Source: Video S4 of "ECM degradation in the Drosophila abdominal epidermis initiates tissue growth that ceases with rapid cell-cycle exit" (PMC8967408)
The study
The authors use live imaging, laser ablation and simulations to study growth and tissue mechanics in the abdominal epidermis of living Drosophila pupae. Histoblasts are the small progenitor cells, grouped in nests, that give rise to the adult epidermis; the large polyploid cells around the nests are larval epithelial cells (LECs).

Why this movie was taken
It accompanies the measurements of junctional tension, to look at apical myosin II over development. No treatment is mentioned. Sqh::GFP reports myosin II; E-cad::mCherry marks apical cell junctions. Top panel: Sqh::GFP alone, grey. Bottom panel: same field, merge of E-cad::mCherry (magenta) and Sqh::GFP (green). Confocal, dorsal-lateral view. The printed clock runs from 19:00 to 37:15 hAPF (hours after puparium formation), which works out at about 5 min per frame; the methods give other intervals. Scale bar 50 µm. Orientation is not stated for this movie; related figures have dorsal up and anterior left.

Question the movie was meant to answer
Where is apical myosin II found in the histoblasts and LECs, and does its level or distribution change over time?

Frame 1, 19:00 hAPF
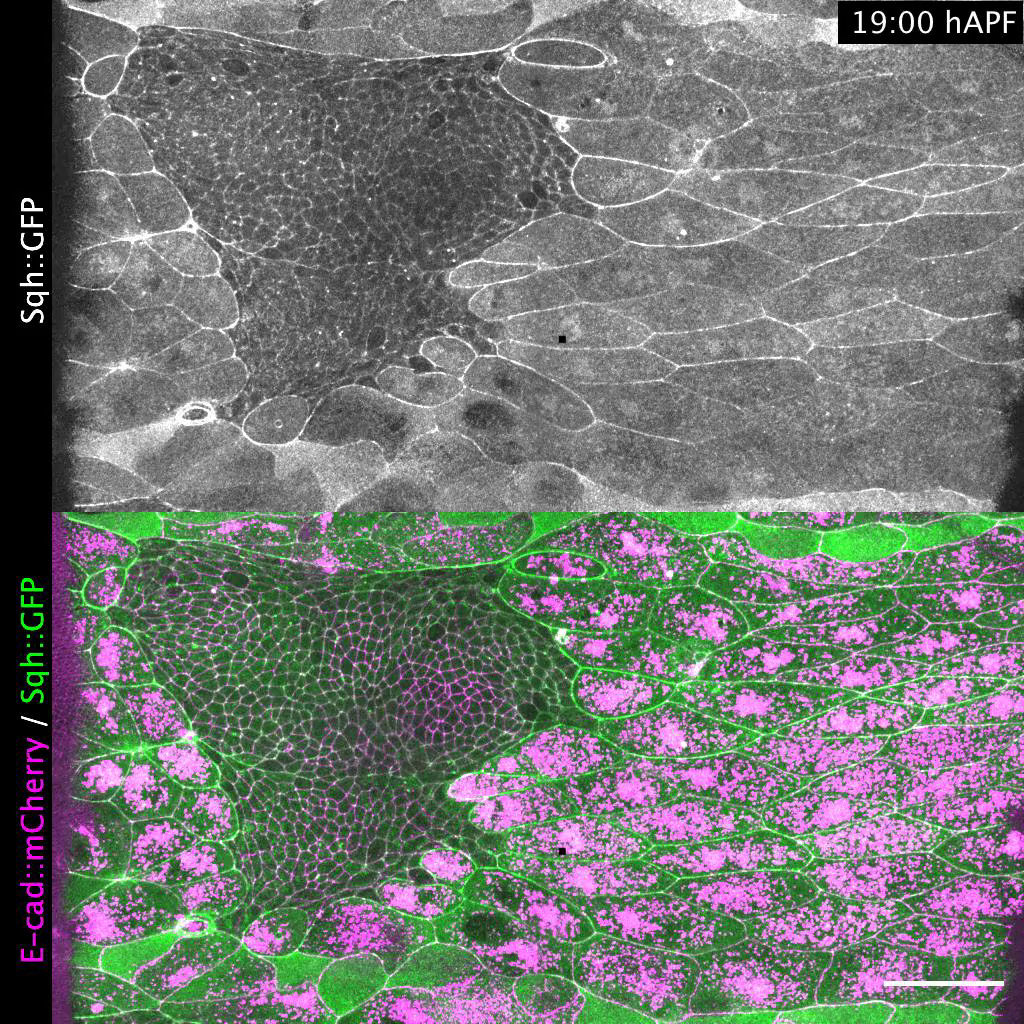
The abdominal epidermis is being rebuilt as a continuous sheet, with diploid histoblasts proliferating and spreading while the polyploid LECs they replace are squeezed out and die, as known from other work. E-cadherin holds both populations together at apical junctions. Non-muscle myosin II, reported through its regulatory light chain Sqh, pulls on actin there or across the apical surface, so its location suggests where contractile force could arise, though its abundance does not measure tension directly. The movie asks how this distribution changes as replacement proceeds.

At 19:00 hAPF the histoblasts already number hundreds of tightly packed cells, so proliferation is well advanced, yet LECs still cover most of the surrounding epidermis. The nest has a larger and a smaller lobe that meet along a fine, nearly straight seam of Sqh-bearing junctions, running from LECs on one flank to LECs in the notch opposite. These are probably the anterior and posterior nests, already joined; in other work myosin is briefly enriched where they first touch (PMC10022687). Histoblasts have clear E-cad outlines but only modest Sqh, in fine junctional lines and scattered apical foci. LECs carry stronger Sqh along their borders plus a diffuse cytoplasmic pool, and it is especially marked around several rounded or oval LECs abutting the nest. Those cells may be constricting before extrusion, but one frame cannot show that. LECs in bands flanking the nest have much higher diffuse Sqh, so LECs are not uniform. The abundant mCherry granules inside LECs are probably endolysosomal cargo or autofluorescence, not junctions.

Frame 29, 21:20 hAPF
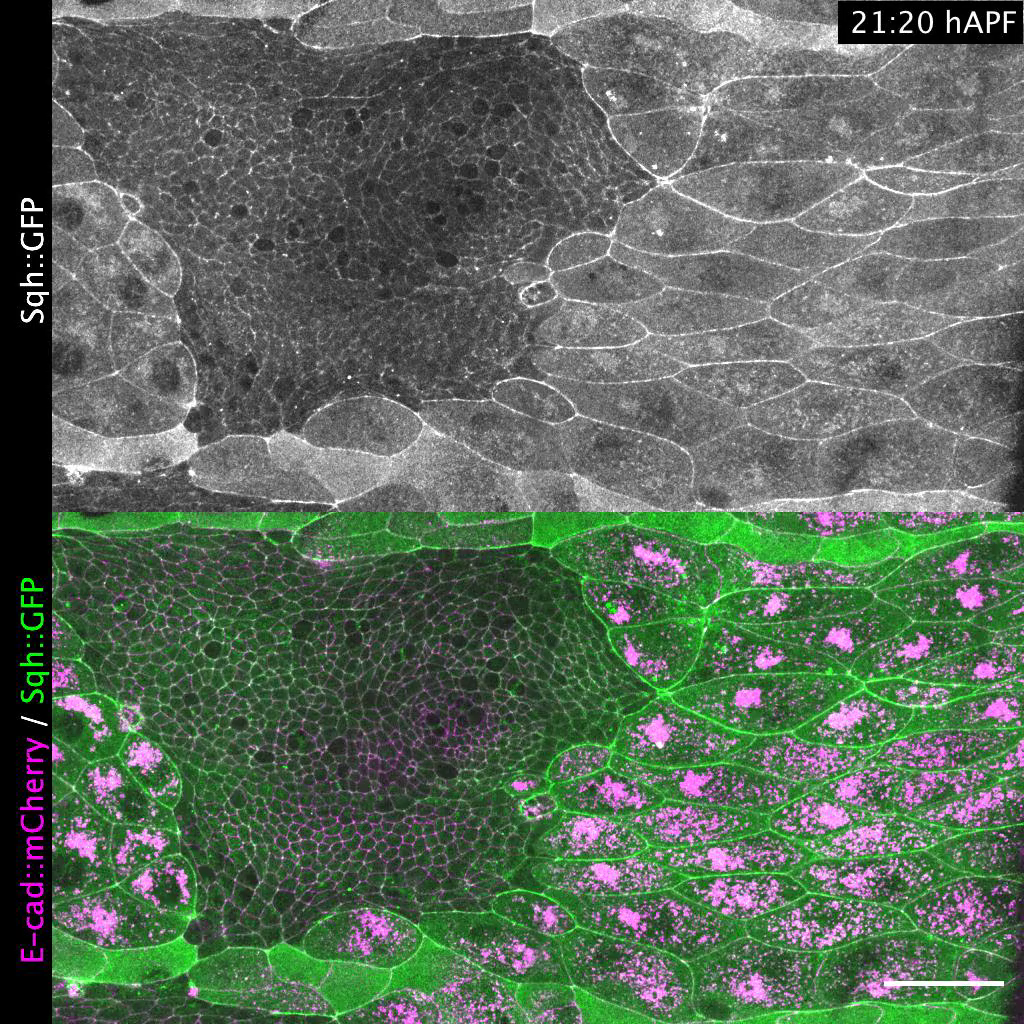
LECs are now being removed by apical constriction as the histoblast nest spreads into their place, which supports the earlier suspicion about the rounded border LECs. Removal is under way from the first minutes: the Sqh-ringed oval LEC at the nest edge closes to a line by 19:10. Shrinking LECs develop intense Sqh rings and vanish, leaving neighbours meeting at bright stars or, where the cell was elongated, at linear scars. Direct histoblast contact is not required, because two spindle-shaped LECs inside the larval sheet close by about 19:40 and 20:20, and a rounded one near the nest goes from a wide ring at 20:35 to a rosette by 20:45. That last collapse takes only about ten minutes. Other ringed LECs close along the nest border meanwhile, and one there is now a small Sqh-rich ring. Actomyosin contraction probably closes each apex; basal extrusion and engulfment by haemocytes are known from other work but not visible here.

The nest advances on both flanks, so drift alone cannot explain its growth. Its scattered rounded, Sqh-poor cells, which change position between frames, are probably mitotic histoblasts supplying new cells. Histoblast junctional Sqh remains modest. Elsewhere, LEC borders stay Sqh-rich, with no clear tissue-wide switch yet.

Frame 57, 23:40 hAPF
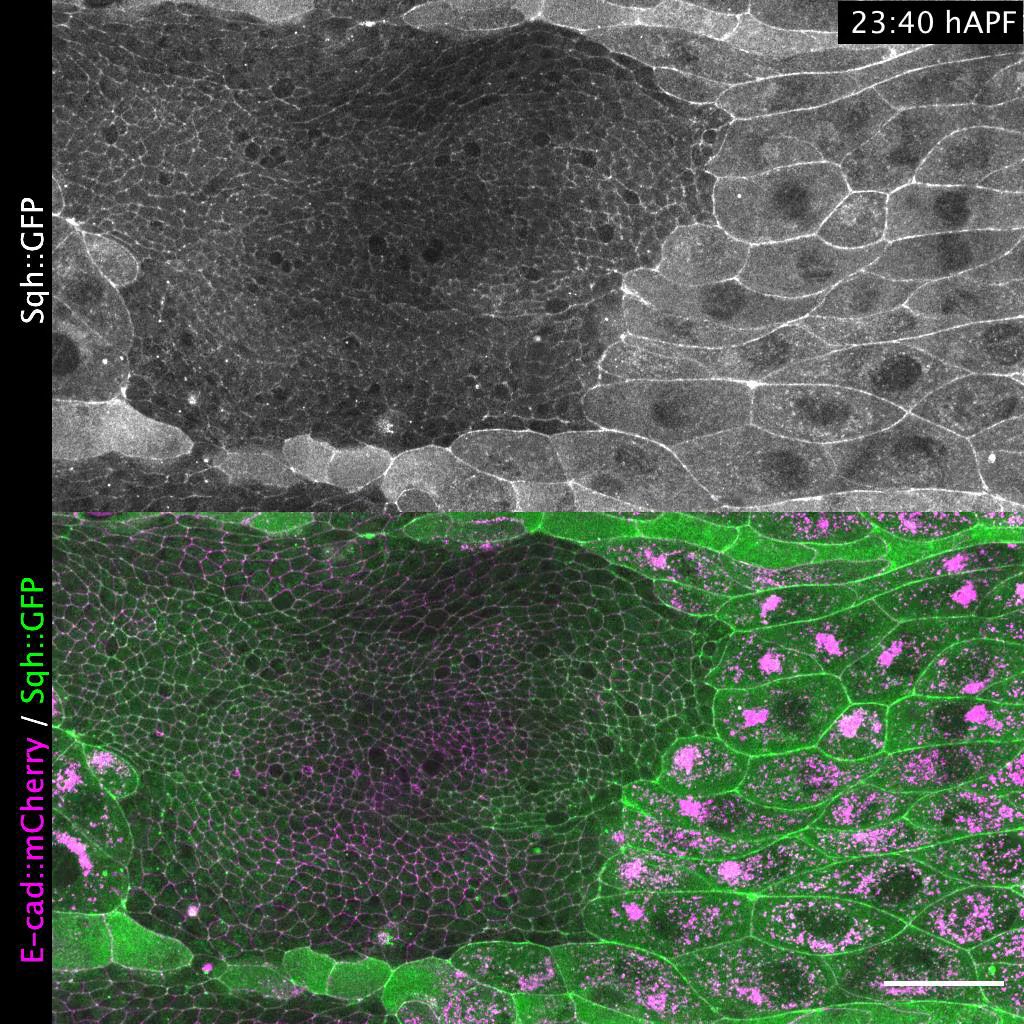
LEC loss is now scattered across the larval sheet as well as along the nest edge, and each closure is a local burst of myosin. Three LECs with no contact with the nest shrink, close and leave star-shaped Sqh foci between about 22:30 and 23:15. One goes from a sizeable oval to a scar in roughly 45 minutes, so the final collapse is fast. Older stars fade into ordinary junctions, suggesting that neighbours dismantle the excess actomyosin after sealing. A rounded, Sqh-ringed LEC two cells from the nest has also shrunk and is probably next.

At the border, LECs likewise constrict away, including a triangular one and a large one beside the high-Sqh band, and histoblasts advance into the vacated space. Rounded, Sqh-poor cells persist in the nest, consistent with continued division. Histoblast junctional Sqh remains low; the darker nest centre may partly reflect tissue curvature. High Sqh thus still marks LECs, peaking transiently as they close.

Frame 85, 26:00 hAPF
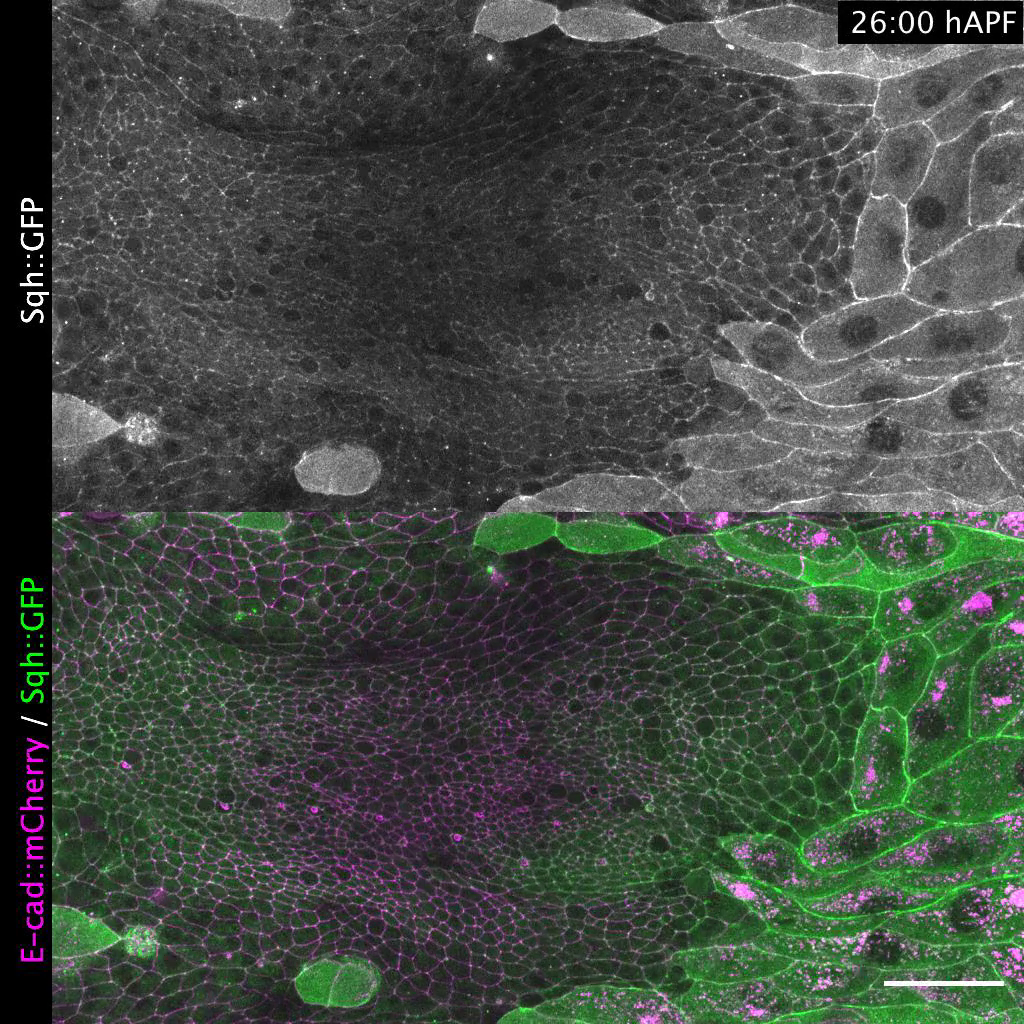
Histoblast patches, probably including the nest of the neighbouring segment, are now joining into a continuous sheet as the larval cells separating them disappear. The LEC cluster on the far flank dwindles to a sliver at the edge of the field by about 25:25 and is no longer seen after about 25:50, so its final closure is not fully shown. One Sqh-bright LEC band breaks up, leaving a pair of LECs as an island ringed by histoblasts; the opposite band opens too. In the broken band, one LEC narrows to a bright slit by 25:35 while diffuse Sqh spreads beyond its outline, and a granular, Sqh-rich ball lies at that spot by 26:00. This fits an apex that closes first while the cell body rounds up beneath, perhaps inside a haemocyte.

At the main front, the rounded LEC suspected earlier collapses to a star by about 24:05. Its larger neighbour instead narrows across the front and lengthens along it, its borders strongly Sqh-positive. Histoblasts advance there by roughly 60 µm, so that LEC may be squeezed by their pushing, by its own contraction, or both. Histoblasts behind the front are larger, with clearer Sqh outlines than those in the centre, suggesting that they spread or are stretched. A spaced row of E-cad-rich spots appears inside the nest, probably the first sensory organ precursors. Across most of the nest, junctional Sqh is fainter than before.

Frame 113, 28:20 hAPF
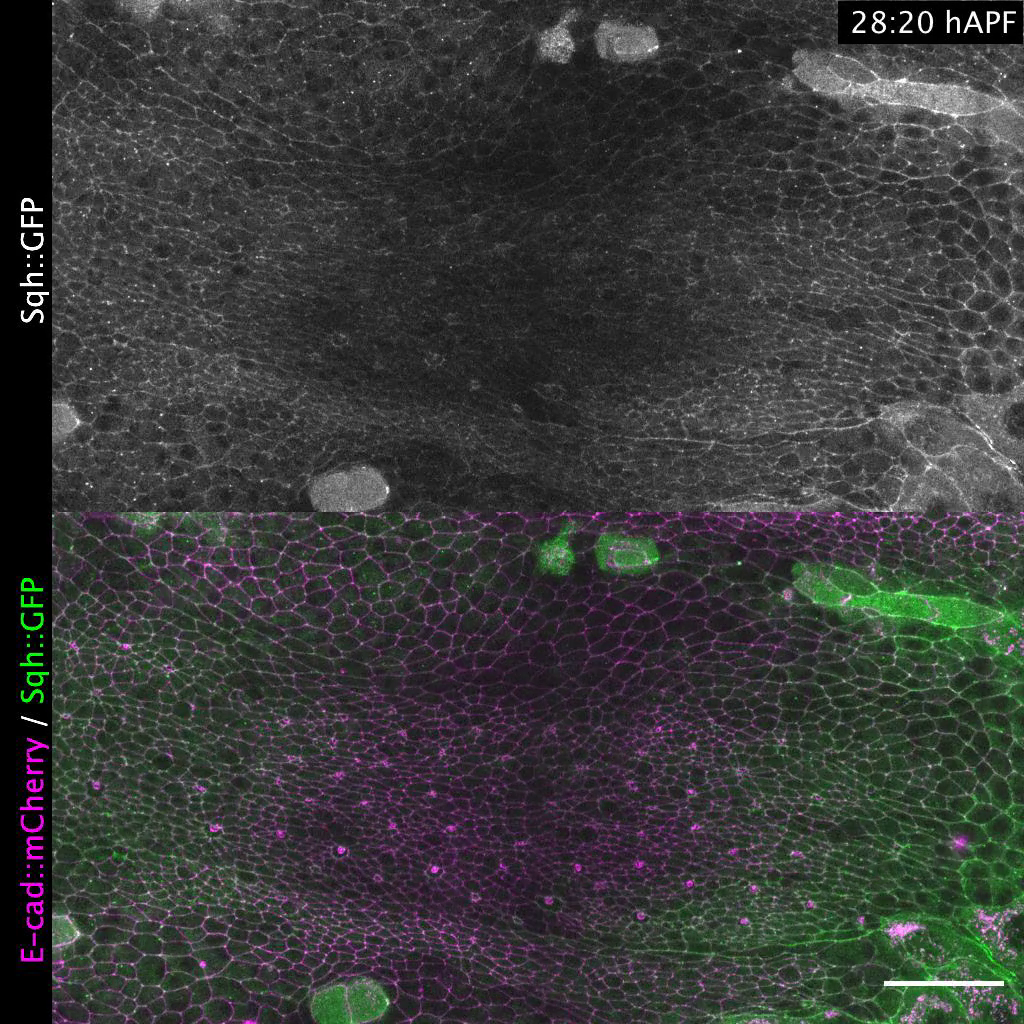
Histoblasts are now overtaking the main larval front. The narrowed LEC lining it thins to a strip and is gone by about 27:10, and histoblasts advance at least 70 µm, leaving LECs mainly in two retreating wedges. At one wedge, elongated histoblasts align their Sqh-bearing junctions into long, nearly straight lines leading to the LEC tips. The brightest continues the seam between the two histoblast lobes, so it probably marks anterior and posterior cells that have just met as the LEC between them left. In other work myosin rises at such first contacts and returns to normal within an hour, and stays on a junction after ablation (PMC10022687), so these lines cannot be read as tension.

A pair of Sqh-bright band LECs comes apart. In the first, the E-cad-outlined apex shrinks inside a wider Sqh-positive body from about 27:55 and closes to a bright spot by 28:15, and only then does the body become granular. Its partner now shows the same small apical ring inside a wider body. The apex therefore closes before the cell body breaks down; death or engulfment of the body is likely but not shown. The island pair shrinks only slightly, so encirclement alone does not trigger prompt removal. Other work describes a single row of LECs persisting at the segment boundary (PMC3314956), which this band may be.

Within the low-Sqh nest, spaced small E-cad-rich rings multiply, some with Sqh, fitting sensory organ precursors.

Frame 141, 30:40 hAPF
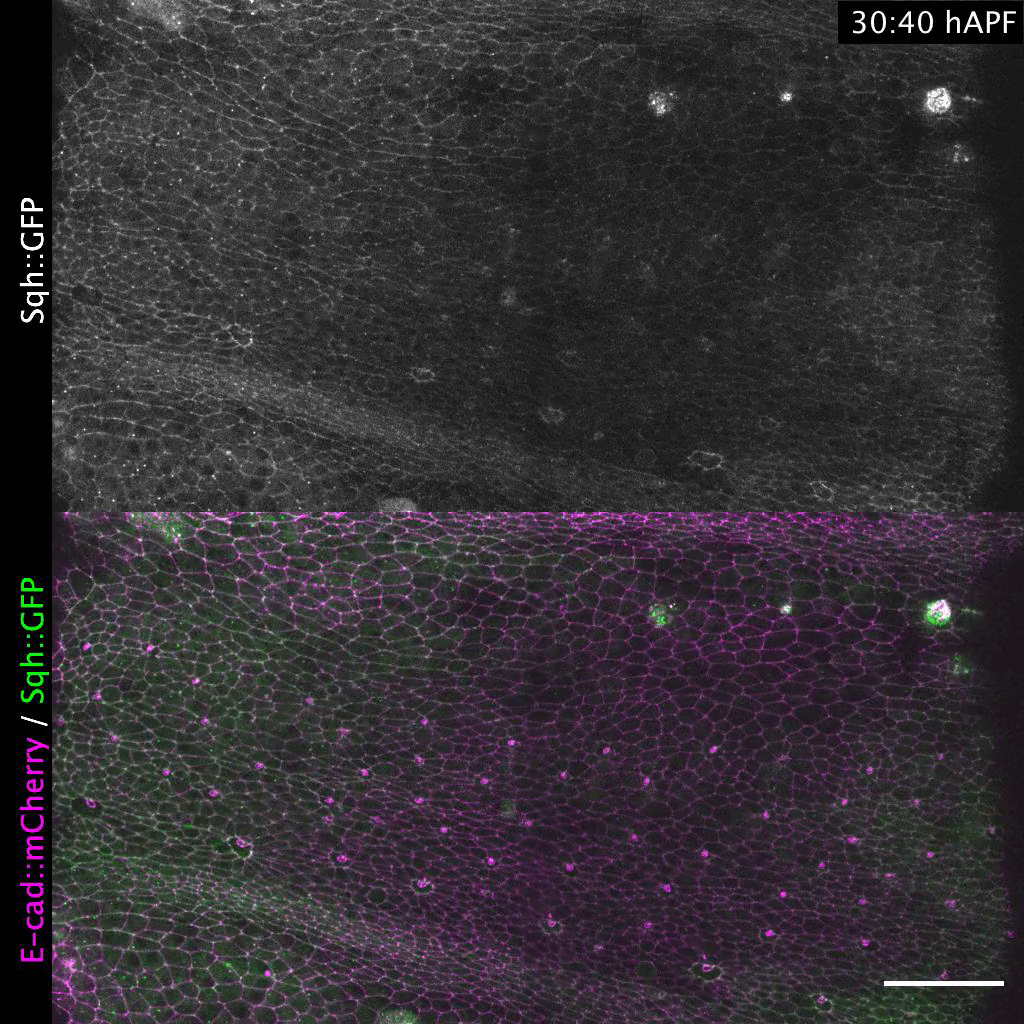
Larval clearance is nearly finished here, and the histoblasts now form an almost continuous sheet. The last LECs go quickly. The LEC with the constricted apex closes its E-cad ring by about 28:50 and becomes a granular ball. The strip-like LECs lose their outline between about 29:30 and 30:30, beside Sqh- and E-cad-containing bodies that are probably dying fragments or haemocytes carrying them. One member of the island pair fragments by 29:30 and the other shrinks. The wedge at the end of the seam also disappears, but at the edge of the imaged tissue, so its extrusion is not shown.

Rounded, Sqh-poor cells, frequent two hours or more earlier, have become rare, so division is probably ending; wild-type recordings from the same study show most histoblasts passing from dividing to arrested between 24:15 and 31:45.

As LECs disappear, the straight Sqh lines fade by about 30:15 and nearby histoblast junctions dim while E-cad stays clear. This fits a brief enrichment at newly joined junctions, though curvature could contribute. A band of narrow, aligned histoblasts keeps higher Sqh, perhaps in or near the posterior compartment. Beside it, a spaced row of Sqh-outlined, E-cad-rich clusters persists and enlarges, favouring developing sensory organs over delaminating cells.

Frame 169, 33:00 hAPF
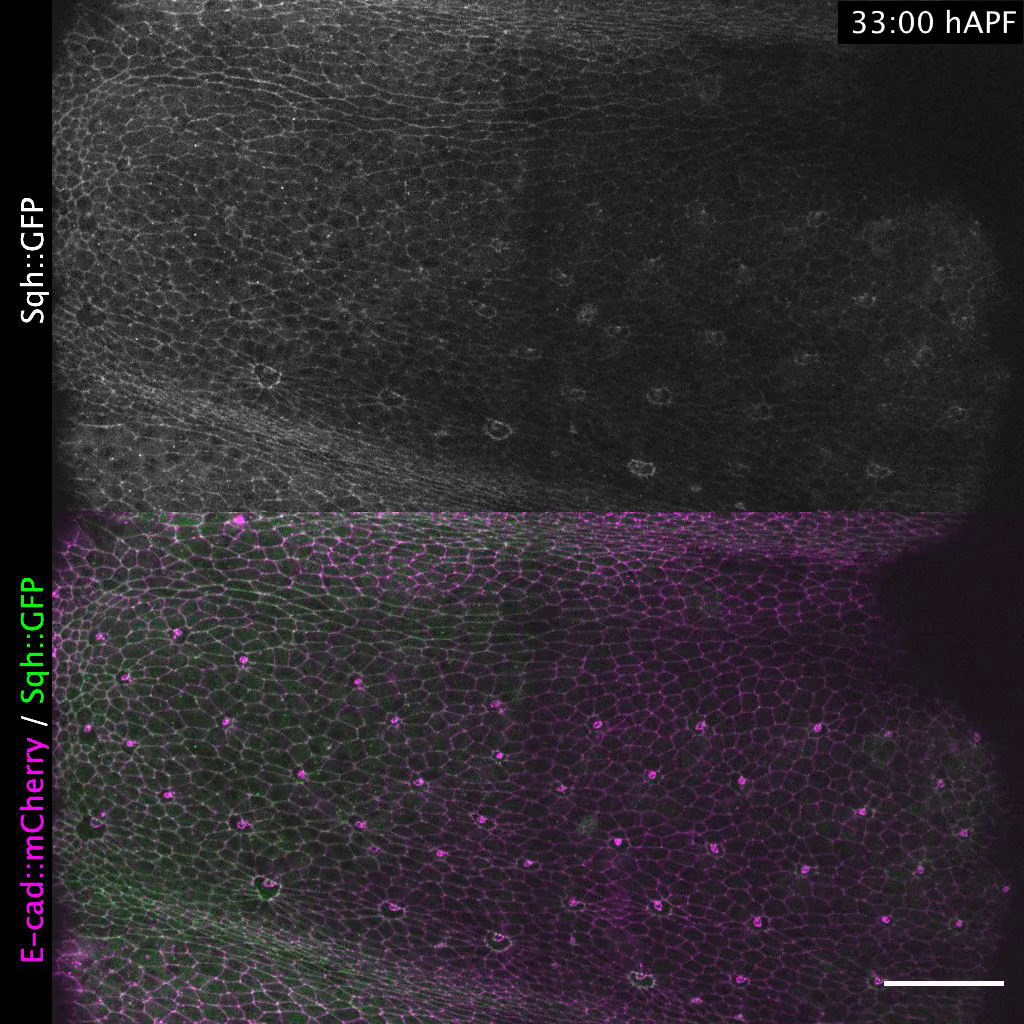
With the larval cells gone, the system is shifting from replacement to spreading and patterning of one histoblast sheet. The brightest granular, Sqh-rich ball stays near its place for about two hours, dims unevenly after 31:50 and is gone by 33:00 while histoblast junctions around it stay intact. This fits dying LEC material being digested or carried away beneath the sheet. A fainter granular body, with no E-cad ring, remains among the sensory clusters.

Central histoblasts now have visibly larger apices, and the E-cad-rich clusters move apart by about 40% across the narrow-cell band's direction but only about 13% along it. The tissue therefore expands rather than merely drifts, and mainly along one axis, probably the anteroposterior one. Few rounded cells remain, so cell spreading probably contributes most, although flattening curvature could exaggerate it. Histoblast junctional Sqh stays low, higher in the narrow-cell band and in arched lines of aligned junctions.

Sqh rings become clearer around the clusters, especially the large ones near that band, strengthening the sensory-organ reading and suggesting local actomyosin remodelling. The growing dark notch lacks a Sqh cable, so tissue has probably left the focal volume. A sharp step in Sqh brightness suggests image tiling, weakening earlier readings of regional differences.

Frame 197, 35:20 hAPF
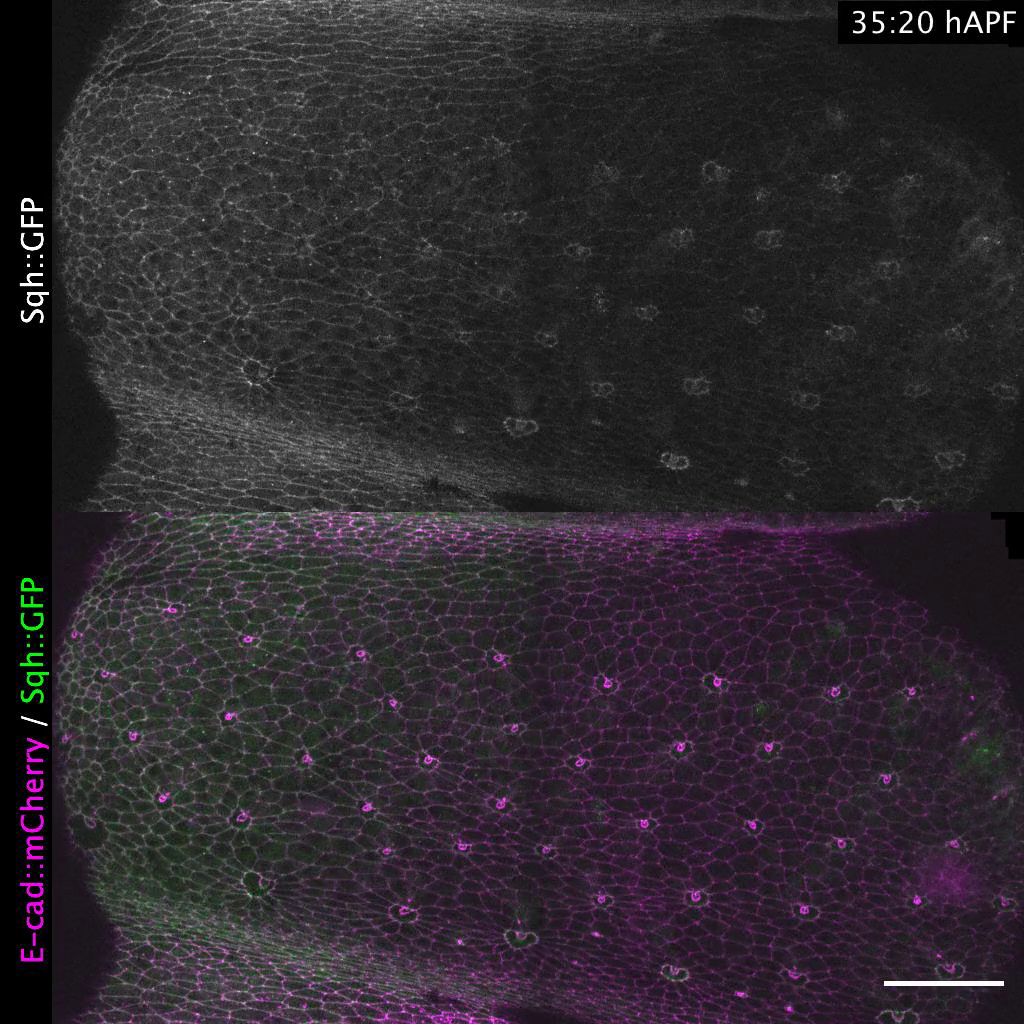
The histoblast sheet is still spreading, but more slowly, while its sensory organs take shape. Clusters separate by about 12% across the narrow-cell band's direction and 5% along it, with intact E-cad outlines between them, supporting real expansion that remains strongest on the probable anteroposterior axis. Their compact E-cad spots open into small rings, and Sqh outlines sharpen around many more of them. Neighbours of the largest clusters are arranged in rosettes with spoke-like junctions. This probably reflects bristle cells reshaping apically as surrounding cells adjust, with myosin concentrated at that interface. In the adult segment bristles are confined to part of the anterior compartment and absent from its most posterior strip and the posterior compartment (PMC2409322), and large ones lie toward the posterior of the tergite, so the narrow-cell band may be near the segment's posterior edge.

Cells beyond that band become long parallel to it and narrow across it, as if stretched along it, squeezed by the expanding field, or tilted away from view. The band keeps higher Sqh, while most histoblast junctions stay low. The notch refills with intact cells, confirming a focus effect; the new dark margins lack a Sqh cable and are probably the same. The granular Sqh body lying among the clusters fades to specks, while the epithelium around it stays intact.

